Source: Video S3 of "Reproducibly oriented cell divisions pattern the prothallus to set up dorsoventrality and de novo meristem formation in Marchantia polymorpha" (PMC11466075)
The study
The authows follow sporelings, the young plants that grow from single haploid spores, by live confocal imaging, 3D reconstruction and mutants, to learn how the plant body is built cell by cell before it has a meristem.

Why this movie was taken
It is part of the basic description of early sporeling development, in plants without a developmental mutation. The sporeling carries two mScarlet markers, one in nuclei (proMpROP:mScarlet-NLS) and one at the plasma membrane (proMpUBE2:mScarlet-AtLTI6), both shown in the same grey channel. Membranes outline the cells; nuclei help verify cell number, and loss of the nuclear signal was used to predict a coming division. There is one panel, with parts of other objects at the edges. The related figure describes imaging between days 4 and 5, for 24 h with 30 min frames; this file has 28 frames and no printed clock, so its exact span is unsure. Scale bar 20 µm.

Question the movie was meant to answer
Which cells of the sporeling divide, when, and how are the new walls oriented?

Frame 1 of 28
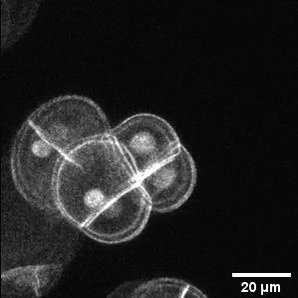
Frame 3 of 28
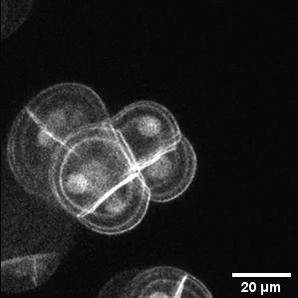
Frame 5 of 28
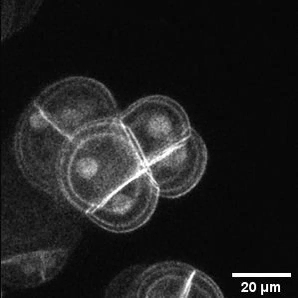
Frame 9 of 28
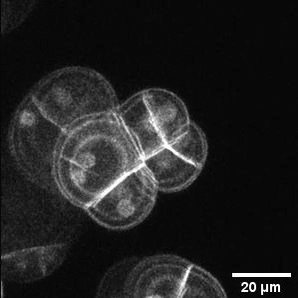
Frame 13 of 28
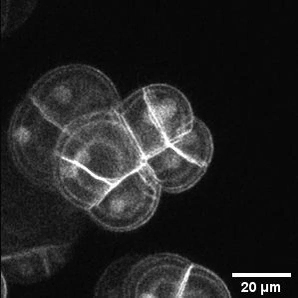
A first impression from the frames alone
Two cell plates are anchored at the free outer side first and reach the axial partition last. Seen: in frame 7 the upper outer-lobe plate joins the outer wall and fades toward the axial partition; in frame 9 the largest cell's short plate likewise touches the outer wall before it spans the cell in frame 10. Established knowledge: vacuolated plant cells can complete cytokinesis in a polarized way, with the phragmoplast anchored on one side. Inference: a shared outside-to-inside direction would mean that the outer attachment is fixed first and the inner landing point is set later, possibly by guidance at the old partition. The notes treat one-sided growth in the largest cell only and do not compare directions between cells.

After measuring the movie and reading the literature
One new wall seems to join outside first
In one of five divisions caught part-way in two young liverwort plants, the new wall is visible at the cell's free outer side while its inner end is still missing; the other four do not show this, so no shared direction is established.

The claim of a shared outside-to-inside direction does not hold on the available count. Of five plates caught part-way, two in this movie and three in mmc3, only one is outer-joined with its inner end undetected.

Plant cells divide by building a cell plate between the daughter nuclei and extending it to the mother wall. The largest cell supports the sighting. It has no continuous wall in frame 8. In frame 9 a plate runs from the outer contour past the nuclei and dies away; the last inner sixth is undetected and is filled in frame 10. A connected-path control agrees. The plate is brightest beside the nuclei, not at the outer wall.

The upper cell goes against the claim. Its frame 7 plate does fade inward, but a connected path through its inner part stands above all six offset paths (16.4 against at most 8.2). It therefore probably already reaches near the partition, although frame 6 has a slight excess on the same path. Two further divisions in this movie are not caught in a usable state.

In mmc3, two plates have signal at both ends when first seen, one only marginally at its inner end, and the third is strongest mid-cell. In mmc2 one plate keeps an outer-bright, inner-faint profile in all 11 frames measured between 74 and 85. A flat view can therefore make a lasting wall look half-built. mmc9 could not be scored.

I also tested the plainest cause, distance. The nucleus before division lies near the middle of the future plate in the largest cell and slightly nearer the inner end in the upper cell. So nearest-wall-first does not explain both, and the cause stays untested. Guidance at the old partition has no evidence here; it would need 3D imaging of a phragmoplast marker every few minutes.

The best reading is ordinary outward growth in which one cell's plate meets one side early. Arabidopsis root plates attach unilaterally and not synchronously (PMC10355833). What is left is one apparent Marchantia case. The source paper's Figure 1H shows this sporeling, including the faint upper plate at t7, but skips frame 9. Passages read by keyword describe division orientation, not attachment order. A rule limited to oblique divisions is not excluded, since the mmc3 plates are of other kinds, but it rests on one of two cells in one sporeling.

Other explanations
(1) Projection, tilt, nuclear overlap or sparse z planes. For: a plate in mmc2 looks outer-bright and inner-faint in all 11 frames measured between 74 and 85 (frame 81 not measured), e.g. 92, 105, 48, 30, 7, 5 in frame 76. Against: in the largest cell the inner end appears in the next frame with little shift. About 20% for the largest cell; about 50% for the upper cell's fade.
(2) Common outer anchoring with guidance at the old partition. For: one clear cell and one fading cell. Against: 4 of 5 plates do not show it; guidance has no test in this movie. About 7%.
(3) Membrane marker entering an already complete plate from its attached side. For: PI(4,5)P2 in Arabidopsis is proposed to do so. Against: the brightest part is beside the nuclei. About 10%.
(4) Drift, bleaching or saturation: shifts are small and the plates gain signal. Under 3%.

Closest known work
Nearest: PMC10355833 (opened, passages). Arabidopsis root cell plates attach unilaterally and not synchronously along their periphery. Same: one side attaches first. Differs: root cells, 3D, microtubule marker, no stated preference for a free outer wall. Left as new: one apparent case in a Marchantia oblique division, free outer side first.
PMC11112166 (opened, passages): wild-type Marchantia phragmoplasts extend straight across gemmaling cells; attachment order not in passages read. PMC4171706 (opened, passages): moss and tobacco phragmoplast guidance by myosin VIII; no attachment-order hit. PMC12804373 (opened, keywords): review, no one-sided attachment hit. The classic report of polarized cytokinesis in vacuolated cells is recalled only, not found.

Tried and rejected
Distance to the nearest wall as cause: not supported in the upper cell, marginal in the largest. A straight-line profile made the upper plate look broken; a connected ridge search and its offset-path control show it continuing. My first mmc2 line missed the plate after frame 74 and was re-placed. mmc9 as a second plate-to-disc series: walls not visible enough. Literature searches for sporeling cytokinesis and asymmetric expansion gave nothing closer. Not possible here: a z stack, a phragmoplast or vacuole marker, or intervals of a few minutes.

